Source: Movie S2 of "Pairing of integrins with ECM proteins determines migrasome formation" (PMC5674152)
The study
The authors study migrasomes, large vesicles that grow on the tips or intersections of retraction fibers at the rear of migrating cells and are left behind as the cell moves on. They ask how integrins, receptors that connect cells to the extracellular matrix, relate to these structures, using tagged proteins in cultured cells on different matrix proteins.

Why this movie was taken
It follows an integrin and a migrasome marker together in live cells. Normal rat kidney (NRK) cells on a fibronectin-coated chamber express integrin α5-GFP (green) and TSPAN4-mCherry (red; TSPAN4 labels migrasomes). Time-lapse interval 8 min. The file has 49 frames but only about 21 distinct ones, so file frames are not all separate time points. No clock or scale bar is visible in the first and last frames, and the scale is not stated. Both show a single field with only green signal, so it is unsure whether red is shown at all; file order and caption point to Movie S2, but a green-only TSPAN4-GFP movie (Movie S1, every 200 s) cannot be excluded.

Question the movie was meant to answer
Where is integrin α5 found, relative to TSPAN4, on retraction fibers and migrasomes, and does its distribution change over time?

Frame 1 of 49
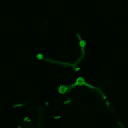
An NRK cell pulling itself forward over fibronectin leaves behind retraction fibers, thin membrane tubes still anchored to the matrix. In earlier work, migrasomes swell on their tips and branch points as TSPAN4 and cholesterol gather into stiff membrane domains. Integrin α5, paired with β1, is the main fibronectin receptor and is reported to mark the sites first, perhaps holding them down (PMC10397319).

Here the trail already carries migrasomes: four rounded swellings sit at or near fiber ends or along their length, so their birth has been missed. The two largest have a bright rim and dimmer interior, as expected for a protein in a vesicle's bounding membrane. The marker is uncertain. Only one label is discernible, whereas the paper's other movie shows two, and the fibers are well labelled: the curved one starts at over half the brightness of its migrasome's rim. In NRK cells on fibronectin, α5 is mostly on migrasomes with very little on fibers (PMC10397319), so this is more probably TSPAN4-GFP than α5-GFP. Swellings outshining fibers also stack more membrane into each pixel. The short streaks and spots beside the fibers, some near faint strands, are probably pieces of older broken fibers, though matrix adhesions could look alike. No cell body is visible to show the direction of migration.

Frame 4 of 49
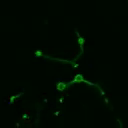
The migrasomes and their retraction fibers hold steady, while the small labelled pieces nearby change posture. All four migrasomes keep about the same size and spacing, and the two largest keep their bright rims; the whole network moves together, so this is field drift, not migration. The spot at the foot of the forked fiber also keeps its place, as an anchor to fibronectin would, though anchorage itself is not shown.

Relative to that fixed network, one elongated streak is now a bent, brighter body with a thin tail, and the streak below the largest migrasomes has become a compact spot, slightly displaced. One acquisition step separates these views. Each piece has stayed close to its own position while bending or balling up, which suits the loose end of an already broken fiber held at one point. Adhesions would be expected to keep their shape better, and endosomes would need a cell here, which is not seen; neither is excluded. Whether the label is TSPAN4 or α5 cannot be told from this change.

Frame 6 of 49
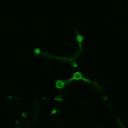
The migrasomes stay put while the smaller pieces around them keep changing shape and brightness close to where they were, so this looks like a fixed network with loose membrane beside it. After the shared field drift is discounted, all four migrasomes keep their size and spacing, with clear rims on the two largest; the leftmost is slightly dimmer. That fits a marker held in the bounding membrane, although steady signal would also allow exchange.

The bright spot at the foot of the forked fiber has shifted from the branch point by about a fifth of a large migrasome's diameter, leaving a longer visible stem. So small a shift may be a cluster changing shape or an attachment giving slightly, and it does not rule out an anchor there. A spot on the long curved fiber has faded, the bent body has shrunk to a faint remnant, and a punctum beneath the largest migrasomes has spread out. None of these pieces has travelled away over three views, which favors tethered fragments swinging through focus over moving endosomes.

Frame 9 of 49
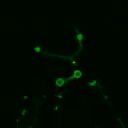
The retraction fiber joining one of the two largest migrasomes to the long curved fiber has probably broken, and its membrane has pulled away from the migrasome. The labelled strand on that side is gone, and a bright, irregular body now sits near the bend where the strand used to run, with the fainter curved fiber still visible beyond it. A thin tube under tension would recoil and bunch up this way after snapping or detaching, concentrating its label; the break itself fell between acquisitions. A fiber lifting out of focus remains possible.

The migrasome that lost this tether keeps its size, its rim and its distance from its still-connected neighbour. It therefore does not need that fiber to stay in place, which is consistent with direct attachment to fibronectin, though the remaining fiber could also hold it. My "fixed network" now applies better to the migrasomes than to every fiber. The smaller pieces keep changing posture near their old positions.

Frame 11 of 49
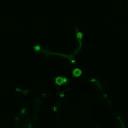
The fiber linking the two largest migrasomes has probably broken, this time with its membrane recoiling toward one of them. The labelled strand between them has vanished, and a compact bright body now sits against the migrasome farther from the curved fiber, on the side where the strand ran. Release near the other migrasome, whose rim is now an unbroken circle, would let a tense tube shorten and gather its label this way. In model membranes, TSPAN4-containing tubes rupture more readily while their swellings stay intact (PMC9950420), which is the pattern here.

Both migrasomes keep their spacing, size and bright rims. The one that lost its first tether now has no visible fiber at all, so the alternative I left open, that the remaining fiber held it, weakens. Direct attachment to fibronectin, perhaps through α5β1, becomes more plausible, although fibers too dim to see could persist.

The earlier bunched body near the curved fiber has shrunk, suggesting its membrane is redistributing or leaving focus. The forked fiber remains intact, though about a quarter dimmer than at the start, through thinning or bleaching.

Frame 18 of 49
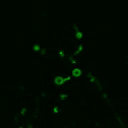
The forked retraction fiber is now breaking up, while the migrasomes it connected survive. It came apart in stages over three acquisition steps: the branch to the upper migrasome detached and the other branch parted from the fork, its membrane thickening midway. That thickened stretch then gave way to a compact labelled spot and a faint one near its migrasome, while the detached upper branch shortened and brightened. Gathering of a slackened tube, or beading of its membrane, would concentrate the label in this way. The short stem and its foot spot stay where they were.

Both migrasomes hold position, and the upper one has rounded up from a teardrop, as if released from a pull. Intact fibers are therefore not needed to hold them, which again favors attachment to the matrix, although α5's role in it is untested.

The compact body on one of the largest migrasomes has opened into a stalk toward its neighbor. This favors a flexible fiber remnant over a docked endosome, though regrowth is possible.

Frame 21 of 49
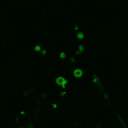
The broken retraction fibers are now relaxing into loose, compact remnants, while the migrasomes remain in place. Over one acquisition step, the stalk on one of the two largest migrasomes folded back from its neighbor and bent sideways, its base still apparently joined to the rim. A free end swinging this way strengthens the case for a flexible fiber remnant over a docked endosome and argues against steady regrowth toward the neighbor.

Elsewhere, the short tail on the far side of the upper migrasome has been replaced by a separate spot, and the labelled fragments from the fork look shorter and rounder. The fork's foot spot has lost about half its brightness without leaving its place. Membrane tubes freed from tension, perhaps having lost actin support, would tend to retract or bead like this, though tilting out of focus could mimic shortening.

All four migrasomes keep their spacing, and the two largest keep bright rims, so the marker stays on their membrane as the fibers fragment.

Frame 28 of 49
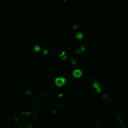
The fiber remnants now behave like loose membrane moving about on tethers, while the migrasomes stay fixed. The remnant beside one of the two largest migrasomes separated from its rim by a dark gap, came back alongside, and now lies compactly against it. Such excursions without escape suggest a thin, flexible link too dim to see, with thermal motion doing the moving, though weak sticking between the membranes could also hold it. The gap means my earlier reading of a base continuous with the rim was too firm.

The body at the end of the long curved fiber likewise lengthened, compacted and lengthened again, so I would now call this fluctuation rather than steady relaxation. The compact remnant from the fork has become several connected lobes, perhaps a crumpled tube opening or beading.

All four migrasomes keep their spacing, and the marker still outlines the two largest. Their immobility beside such mobile debris strengthens the case for attachment to the matrix, without showing which receptor provides it.

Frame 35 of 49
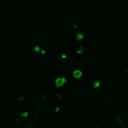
The fiber remnants keep flexing around fixed points without drifting away, and the migrasomes stay where they are. Over three acquisition steps, the body at the end of the long curved fiber stretched toward the migrasomes and then balled up again. Farther along that fiber, a spot that had stayed in place vanished in the first step and has not returned, so a piece of membrane there has detached, moved off or been drawn into the fiber. The fork's remnant went from several lobes to two, swung to a new angle, and is now one compact spot. Thermal bending of a slack tube takes about seconds or less, so each view probably catches an unrelated posture, and this compaction need not be lasting.

The fork's short stem is now a faint strand, because the bright spot at its foot has faded; it has not moved. Its upper end lies near the fork's remnant, so a thin link between them is possible, but the strand stops short of the nearest large migrasome.

The remnant on the other large migrasome stays in contact, and small corners on that migrasome's outline may be folded fiber. Both rims persist, with no sign of shrinkage or rupture.

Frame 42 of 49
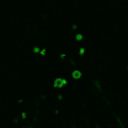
The remnants are still flexing on their tethers, but the one at the end of the long curved fiber has changed more lastingly. Its compact body has become a faint, elongated smear in line with the fiber, with about four fifths of its signal gone, and it stays that way over two acquisitions. Unfolding of a crumpled tube would spread its label out. The signal is too weak for stretching alone, so most of the membrane probably tilted out of focus or detached.

The fork's remnant opened into lobes and is now a small, dim hook, so its earlier compaction was indeed transient. The faint strand left from the fork's stem persists without moving, which suggests that it is stuck to the matrix; it does not visibly reach the migrasome. Meanwhile, the remnant below the upper migrasome balled up and the spot beside the leftmost one became V-shaped, so the remnants move independently.

All four migrasomes keep their spacing, and both large rims persist. One rim is lumpier, perhaps from fiber membrane folded against it; budding is possible, but no released vesicle is seen.

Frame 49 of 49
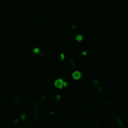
The remnants keep flexing to the end, and only one of them now nearly disappears, while the migrasomes keep their label. Beside the leftmost migrasome, the V-shaped remnant balled up, dimmed, and over the last step faded to a trace, less than at any time since it formed. Bleaching should have dimmed the migrasomes too, so detachment or tilting out of focus is likelier. A single last view cannot separate these, and a streak farther out in the trail has faded and returned more than once. The remnant below the upper migrasome shrinks from its recent bright ball, but only to about its earlier level, and the one against a large migrasome stays within its usual range. The remnant at the end of the curved fiber remains a faint smear. The fork's remnant keeps changing shape beside the stationary stem.

The bumps on the lumpy rim changed position from view to view, which suits loose membrane folded against it better than a bud growing at one site.

Through the end, the marker stays on migrasomes as their fibers fragment. It is probably TSPAN4 rather than α5, so colocalization remains untested, as does whether α5 anchors them.

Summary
Migrating NRK cells leave retraction fibers on fibronectin; in earlier work, migrasomes grow on these fibers where TSPAN4 and cholesterol gather. Here four migrasomes already exist at the start, so the movie shows their persistence after fiber loss, not their birth. The file holds 21 distinct images, 20 steps: about 67 min if this is the 200 s TSPAN4-GFP movie, which is likelier, or 160 min at 8 min. A fiber beside one large migrasome has probably broken by the third step (frame 9; 10 or 24 min), and the link between the two largest by the fourth (frame 11; 13 or 32 min). The forked fiber parts by the sixth (frame 16; 20 or 48 min) and fragments by the seventh (frame 18; 23 or 56 min). Freed membrane gathers into compact remnants, probably because tension is lost. These then flex without drifting away (frames 21–49); the one at the end of the curved fiber dims lastingly from frame 40. Apart from shared field drift, all four migrasomes keep their positions, and the two largest keep bright rims. Matrix attachment probably holds them.

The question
The movie probably does not answer this. It has one discernible label, while the paper's other movie, captioned as TSPAN4-GFP alone, shows two labels in cells and trails; the captions have probably been exchanged. Here fibers are well labelled, whereas in NRK cells on fibronectin very little α5 is found on fibers (PMC10397319). This marker is therefore probably TSPAN4-GFP, though α5-GFP is not excluded. It lies on fibers and on migrasomes, outlining the two largest as rims (frames 9, 18, 49). It persists on migrasomes while the fiber signal breaks up, with no evident progressive recruitment from fiber to migrasome. In the two-label movie, if its channels are α5-GFP and TSPAN4-mCherry, α5 is concentrated on migrasomes (fibers at about 0.1–0.4 of migrasome brightness), while TSPAN4 marks fibers more strongly (about 0.3–0.6). Those ratios come from displayed, partly clipped images.

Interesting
First, migrasomes keep their spacing to within about 6% of a large migrasome's diameter or less for pairs without attached remnants, after visible fibers break (frames 1, 18, 49). They may bind fibronectin directly. I am confident of the immobility, less so of the cause, and unsure about α5's role. In model membranes TSPAN4-containing tubes also rupture while swellings stay intact (PMC9950420). Compare detachment after adding α5-blocking antibody, or on poly-lysine, with laser-cut fibers.

Second, fiber remnants change shape but stay local (frames 18–49), and the small pieces present from frame 1 do the same, so they are probably older fiber remnants rather than endosomes. One outer streak vanishes and returns repeatedly (gone in frames 18 and 37, back in 23 and 45), so fading need not mean loss. The fork's stem stays fixed as a faint strand but does not visibly reach a migrasome. Fast z-stacks with a membrane dye, followed by correlative electron microscopy, would distinguish tethers from focus effects.

Third, one large migrasome carries shifting bumps and an adjacent remnant, while its neighbor stays smooth (frames 35, 49). Folded fiber membrane, possibly being absorbed, seems likelier than budding, but confidence is low. Photoconverting the marker on the remnant would show whether it enters the rim; photobleaching a rim would show whether exchange hides behind its steady signal.

